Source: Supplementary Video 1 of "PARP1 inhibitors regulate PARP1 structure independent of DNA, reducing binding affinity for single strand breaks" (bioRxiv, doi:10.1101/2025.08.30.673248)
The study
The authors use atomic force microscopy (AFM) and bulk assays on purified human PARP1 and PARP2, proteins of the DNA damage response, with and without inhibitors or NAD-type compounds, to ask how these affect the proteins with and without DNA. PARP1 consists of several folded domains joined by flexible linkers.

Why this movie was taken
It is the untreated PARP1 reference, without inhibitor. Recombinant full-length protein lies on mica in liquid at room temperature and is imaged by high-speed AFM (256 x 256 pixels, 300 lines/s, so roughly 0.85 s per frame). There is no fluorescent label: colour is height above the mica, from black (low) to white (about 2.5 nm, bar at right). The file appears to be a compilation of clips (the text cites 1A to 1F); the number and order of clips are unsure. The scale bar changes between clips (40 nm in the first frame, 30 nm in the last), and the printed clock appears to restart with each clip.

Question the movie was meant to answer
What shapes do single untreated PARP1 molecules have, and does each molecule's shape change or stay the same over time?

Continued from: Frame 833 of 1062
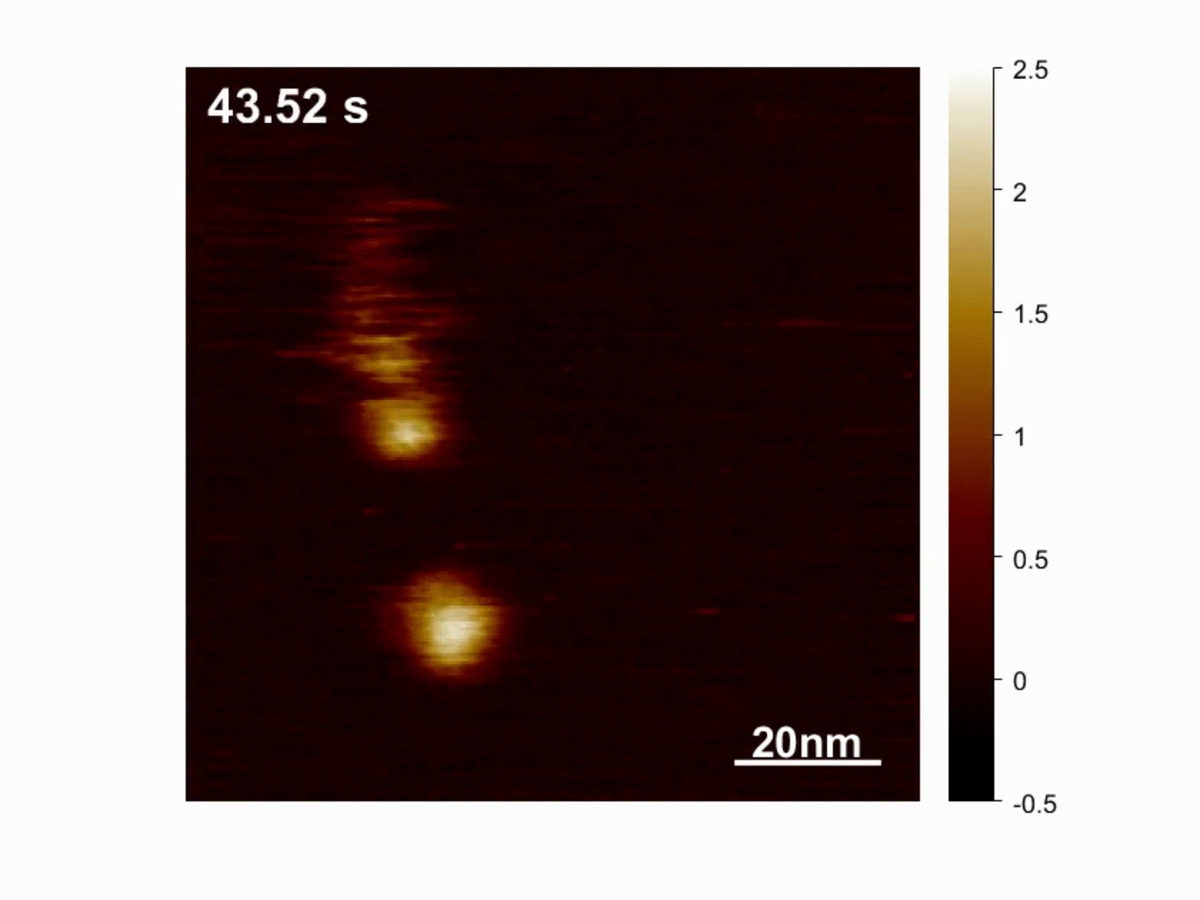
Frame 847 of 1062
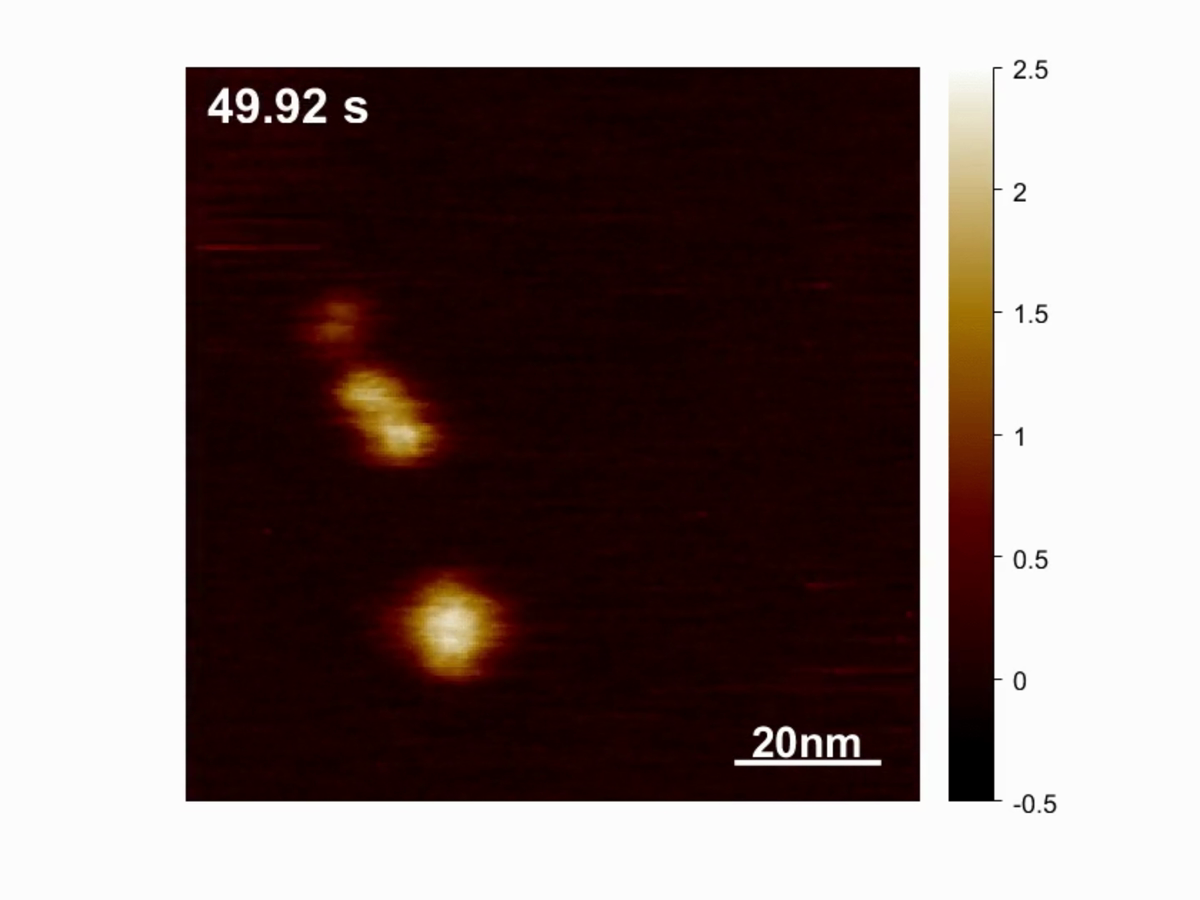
The open PARP1 reels in its sweeping tail and ends as a chain of three resolved parts, which supports the earlier three-part reading. The streaky tail, which swept to about 30 nm, has already shortened to a faint piece about 20 nm from the smooth lobe at 44.8 s. By 47.4 s the two inner parts merge into one oval body, with only a low smear about 13 nm away. They then lengthen and separate again into two touching lobes about 8 nm apart by 49.9 s, so this inner contact is reversible within seconds.

The outermost part changes from streaks into a discrete spot about 1 nm high, roughly 10 nm beyond the nearer lobe, and holds nearly the same place for the last 1.3 s. It has probably touched down on mica or come under less tip disturbance. Its low height suggests a small domain, perhaps flattened, but cannot identify it.

The compact PARP1 becomes slightly rounder and still does not open.

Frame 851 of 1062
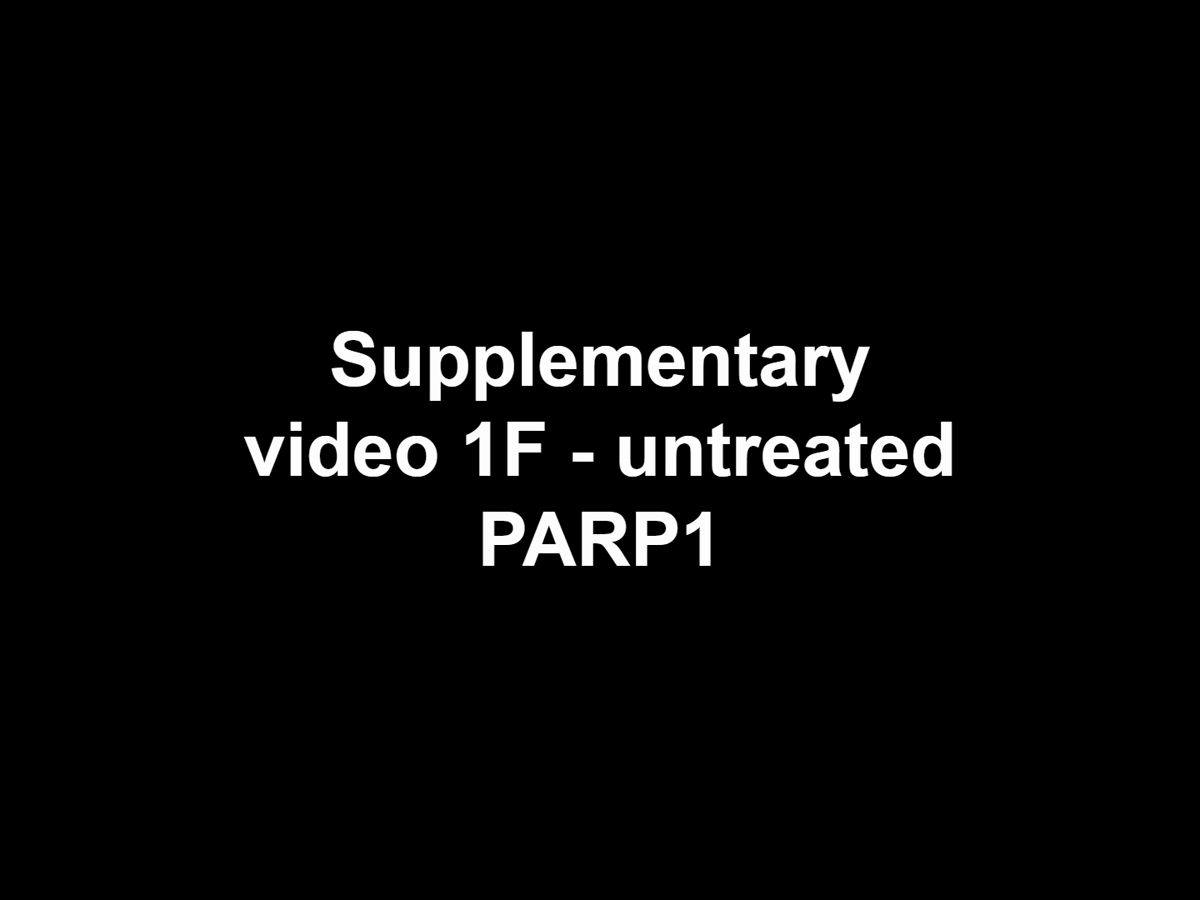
PARP1 shows no new behaviour here: clip 1E ends and a title card introduces 1F, another recording of the untreated protein. When last seen at 49.92 s, the open molecule was still a chain of two touching lobes and a low outer spot, and its neighbour was still one rounded body, so neither had left the mica.

Clip 1E adds that one molecule can pass from widely extended to almost fully gathered and back within seconds, resolving at times into at least three parts. That suits several domain clusters on more than one flexible joint, although the parts cannot be assigned to particular domains. The compact neighbour loosened only at its edge in about 50 s, so slow exchange and trapping by mica or internal contacts both remain possible for closed molecules. Clip 1F, probably of different molecules, is another chance to see a compact PARP1 open.

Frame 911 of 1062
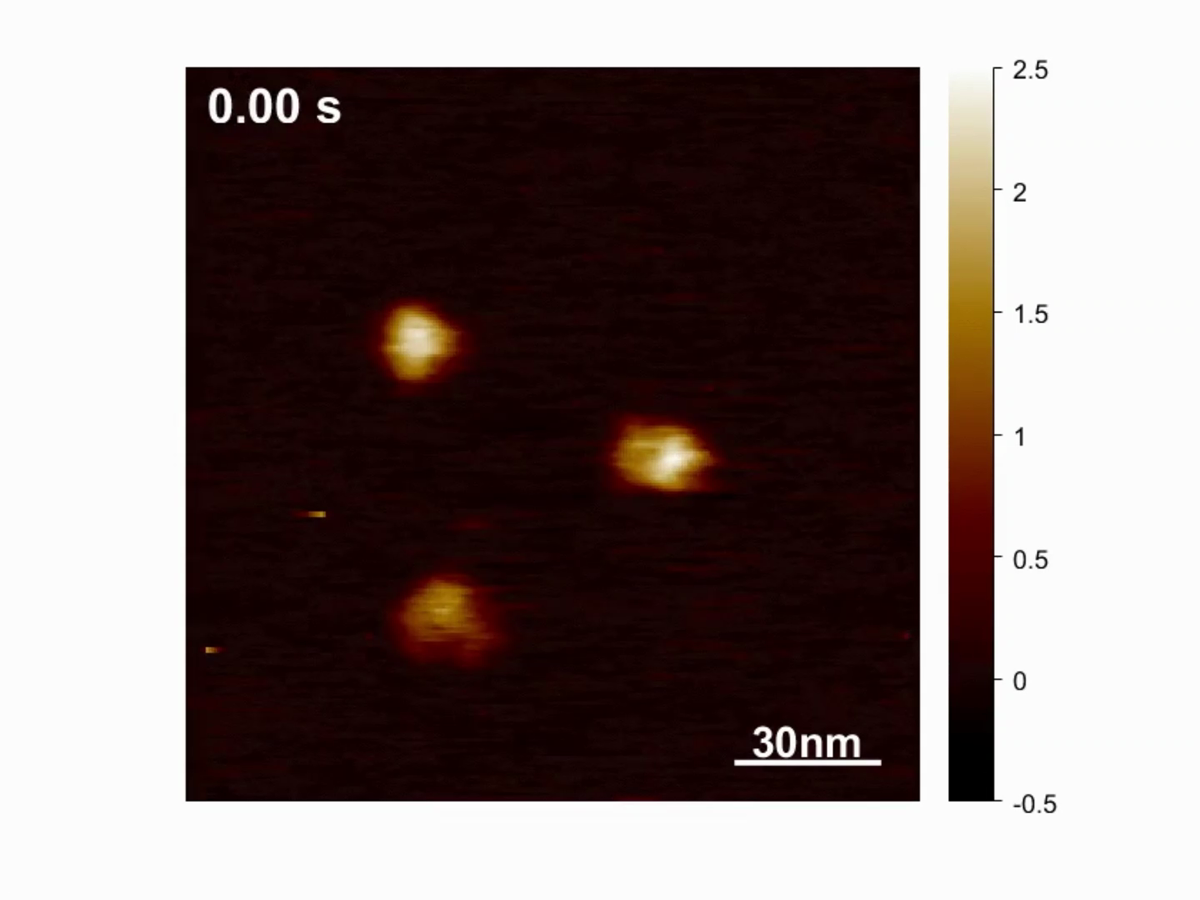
Three PARP1 particles open clip 1F, probably fresh molecules, and all begin as single bodies, so this field gives a good chance to see whether a compact molecule can open. They sit about 56 nm apart, too far for them to be tethered parts of one molecule.

They are not packed alike. One is a round body about 15 nm across, near 2.5 nm high at its centre, as if its domains were gathered together. The second is about 20 nm long, with an off-centre peak near 2.5 nm and a lower shoulder of about 1.5–2 nm, probably two unequal domain clusters in contact. The third reaches only about 1.5 nm but is broader than the first, with a still lower flank. Its domains may lie flatter on mica instead of stacked, although missing material could also make it low.

The second molecule's shoulder and the third's flank are where separation might show first. Two tiny one-line dashes are too brief to identify as protein.

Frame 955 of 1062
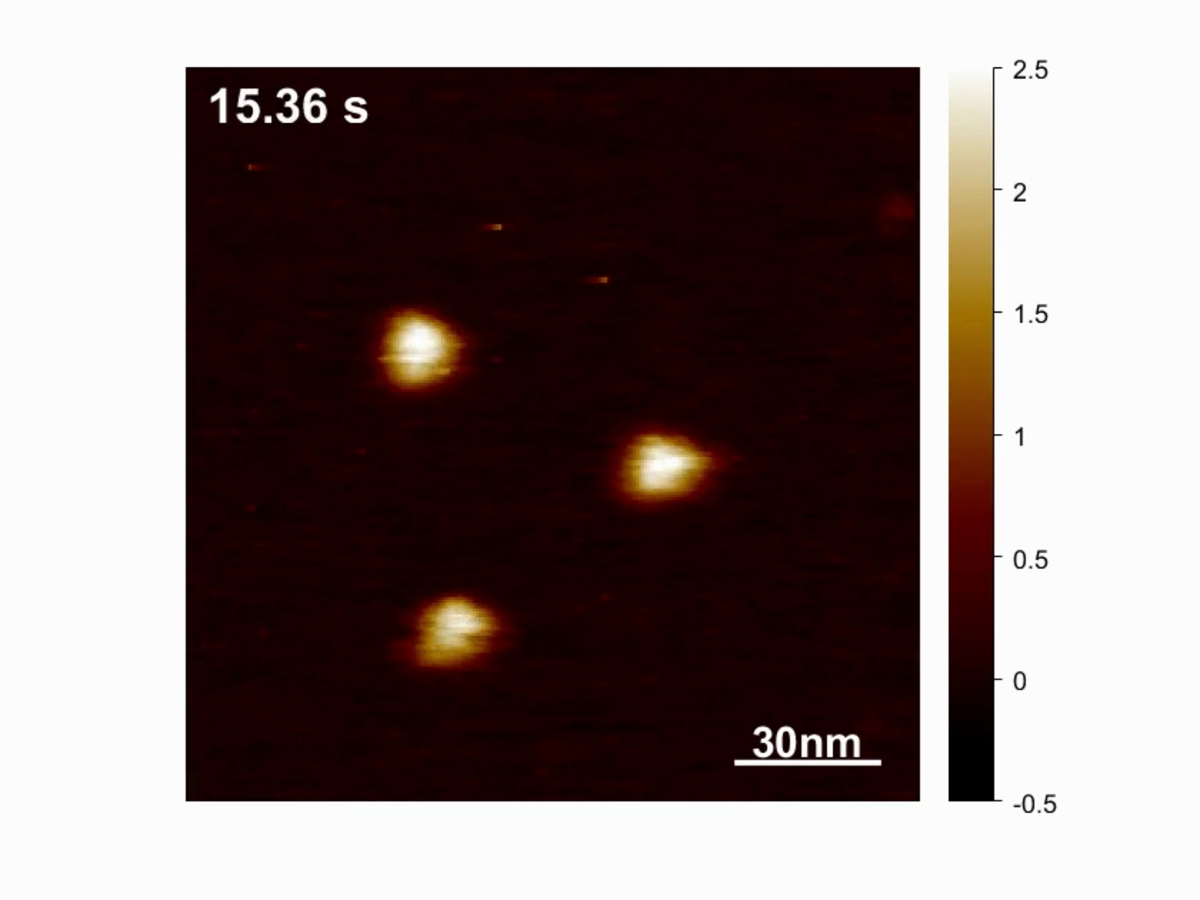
A compact PARP1 opens and closes again, which favours compact and open forms being interchangeable states of one protein. The third molecule first gathers from its broad, low shape into a narrower body about 2 nm high by 1 s, so its initial lowness probably reflected spread domains, not missing material. It stays closed through 9.2 s. One scan later, at 10.2 s, it is a ragged chain about 30 nm long, its main parts roughly 19 nm apart and joined by a bridge. At 11.3 s the arm has shortened, with the parts about 12 nm apart, and by 12.3 s the molecule is one body again. The main body is lower while the arm is out, as if domains had been drawn from it. Thermal release of domain contacts followed by retraction on the linker is probable. Yet the whole particle looks about 40% larger in volume while open. A tip broadens extended and moving objects, which may be enough, but brief contact with a loose fragment is a real alternative, and tip pushing could contribute.

The second molecule separates a small lobe at 7.2 s, from its taller end and not the shoulder I had flagged. It merges again by 8.2 s, and is a shorter, taller body at 15.4 s, probably as domains stack. The first stays round throughout.

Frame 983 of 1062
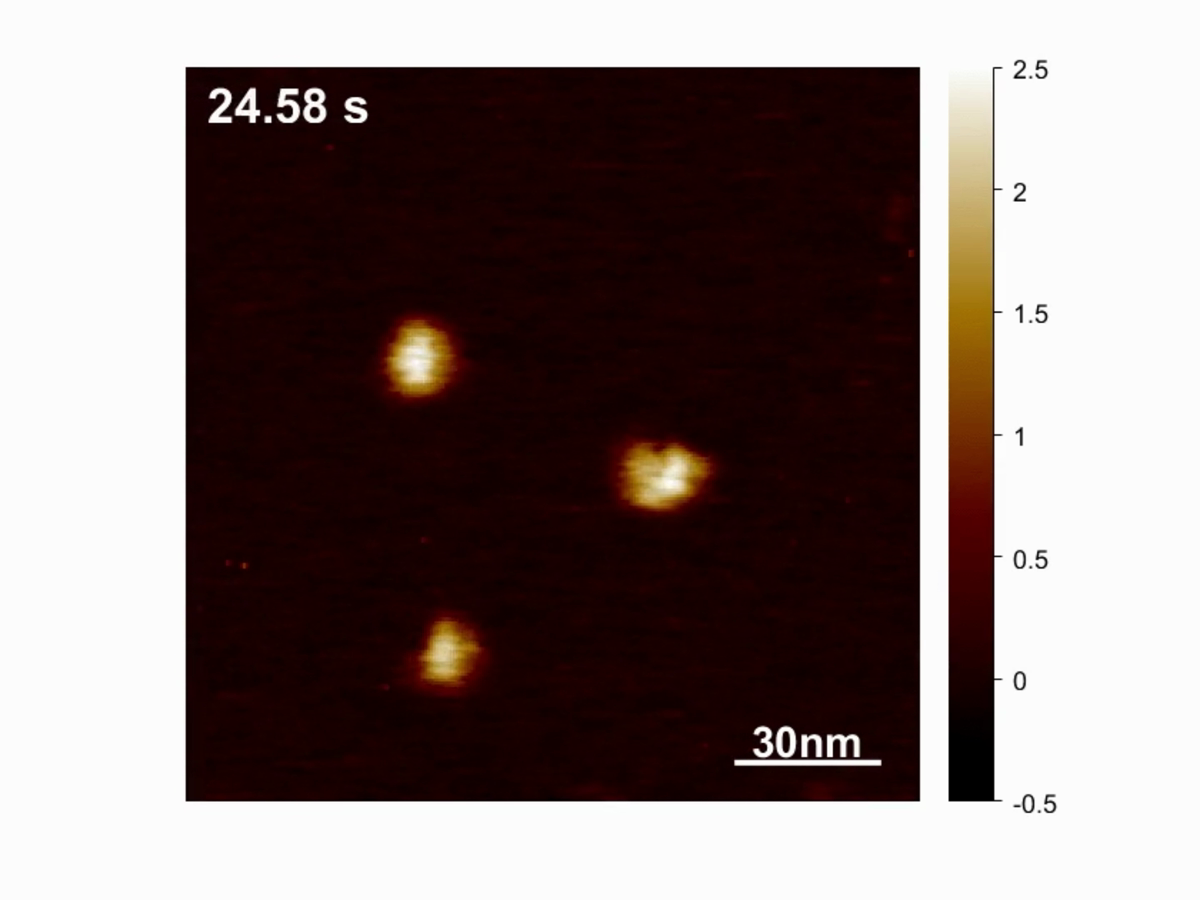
The third PARP1, which opened earlier, rearranges again but does not repeat its wide opening. It lengthens and narrows by 18.4 s. Between 18.4 and 19.5 s its long axis tips roughly 45° the other way, with a ragged arm reaching out on the opposite side; by 21.5 s the arm is gone. A domain cluster probably swung out on its linker, with tip pushing possible.

As the arm disappears, between 20.5 and 21.5 s, the molecule abruptly loses about a quarter of its apparent volume, and it ends as a smaller body, about 12 by 15 nm, no taller than before. The other two keep their volumes across that same step, so a sharper tip or changed imaging does not explain it. Simple folding in would not shrink the volume this much either. The arm may have been lost, or its domains may be moving too fast to image.

The second PARP1 undoes its stacking: it becomes lower by 16.4 s, then shows a notch between two touching lobes from 21.5 s. Its clusters have probably settled side by side. The first stays compact and only narrows slightly.

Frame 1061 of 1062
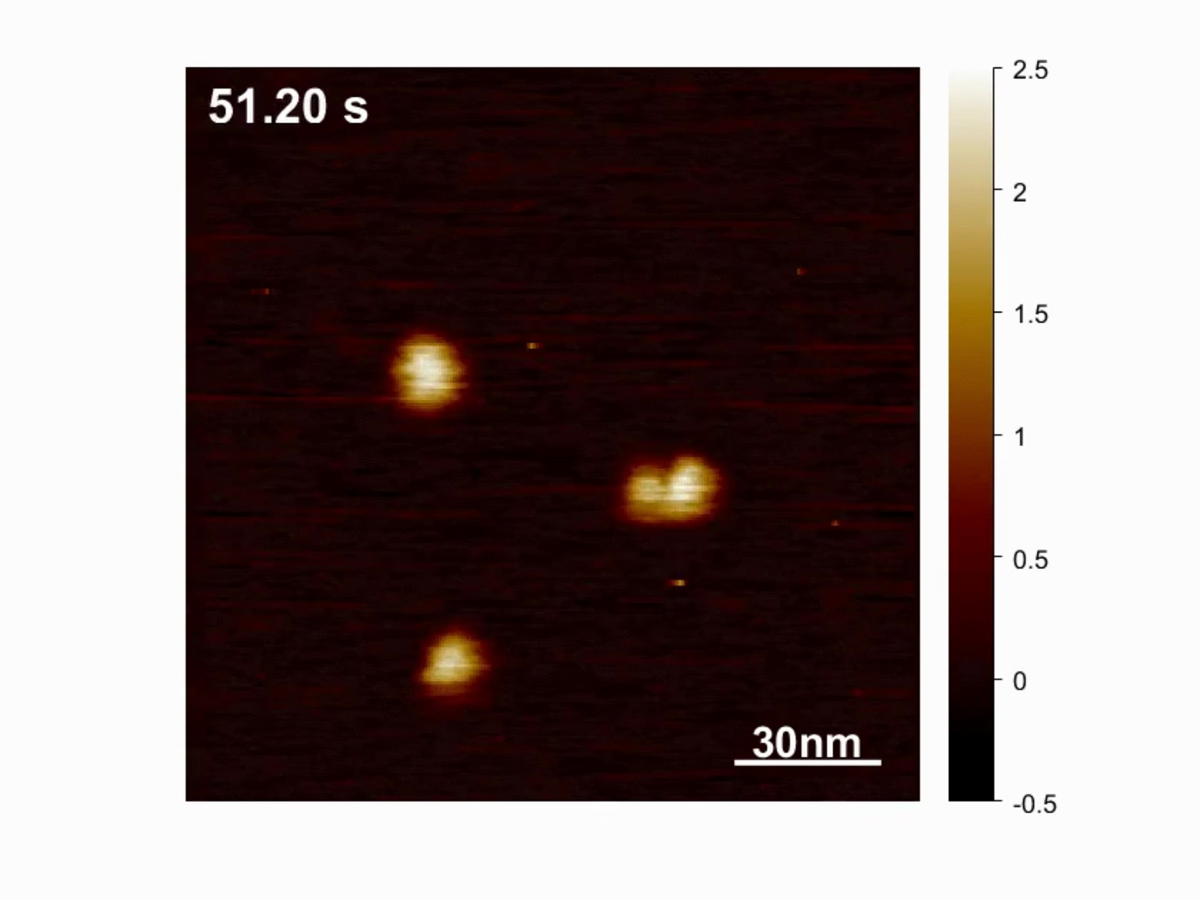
The three PARP1 molecules spend the last 27 s closed, and none reopens in the scans shown. The third, once a 30 nm chain, keeps its small body while its outline shifts by a few nanometres. Its lost area and volume do not return: the volume stays about 30% below its value before the last arm vanished. Compaction alone should roughly conserve volume, so lost material now looks likelier than a passing rearrangement, although unseen mobile domains remain possible.

The second molecule keeps two unequal clusters in contact. Its notch does not simply persist: it closes over around 29–30 s, returns, and is deepest at 41–45 s. One lobe becomes clearly taller by 46–47 s, then by 51 s the heights are closer and a cleft shows between lobes about 7 nm apart. Domains probably shift across this contact without breaking it. The first stays round.

Across the clips, untreated PARP1 varies between molecules and can change reversibly within one, but mobility is uneven. Thermal motion on flexible linkers explains this best; mica and tip effects may tune it.

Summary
PARP1 is a string of folded domains on flexible linkers. Other work shows that these domains behave independently without DNA, and that a break gathers them and relieves autoinhibition (PMC4678113); no DNA strand is visible here, so the movie probably shows the unassembled protein. In 1B, the first clip I followed, three molecules changed lobe spacing over 41 s, one pair closing from 22 nm to 8–9 nm, largely in one jump at 20.5–21.8 s, and then parting to 14 nm. In 1C one molecule merged, opened to 18 nm at 15.4 s and then closed and opened repeatedly, while its neighbour stayed closed. In 1D one pivoted roughly 40° between 20.5 and 21.8 s, and nearly 60° in all. In 1E one swung out and back twice, gathered by 33–37 s, burst open by 43.5 s and ended as a three-part chain at 49.9 s. In 1F a compact molecule opened to a 30 nm chain at 10.2 s and was compact again by 12.3 s. Thermal motion on the linkers is the likeliest driver. Mica contact and tip pushing probably influence which domains move.

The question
Single untreated PARP1 molecules appear as compact round bodies, paired unequal lobes in contact, bridged lobes about 10–25 nm apart, and occasional chains of three parts. Many change shape within seconds, and some changes reverse (1C, frames 421–517; 1E, 757–847; 1F, 911–955). Others, such as the compact molecules in 1C, 1D and 1E and the round one in 1F, stay closed for 40–50 s. The movie answers the question clearly for individual molecules: shapes differ, and at least some interchange. It answers only partly for the population and for protein in solution, because few molecules are shown, mica and tip may matter, and several of the largest changes happen between consecutive scans, so the steps within about a second are missed.

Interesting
Mobility is uneven: some molecules stay closed beside a restless neighbour under the same scan. This could mean slowly exchanging, internally locked states, or mica trapping. I am confident of the difference, not of its cause. Longer recordings at lower force on different surfaces, with single-molecule FRET in solution, would separate these.

One end is often ragged while the other stays smooth (1C, 1E), and in 1E the inner two parts repeatedly merge while the outer sweeps. The joints may differ in freedom, with the outer part perhaps a small domain. I am moderately sure of the pattern and unsure of identity. Domain deletions, or a bulky tag at one end, could assign the parts.

The 1F molecule looked about 40% larger in volume while open, later lost about a quarter of its volume in one scan as a second arm vanished, and did not recover by 51 s, while its neighbours did not shrink at that step. Small loose particles do wander over the mica, one of them for over 20 s in 1C, so a fragment that joined and left is possible beside loss of its own material or hidden mobile domains. I lean towards material leaving, with low confidence in its origin. Volume tracking at several tip forces, plus a gel for cleavage, would test this.

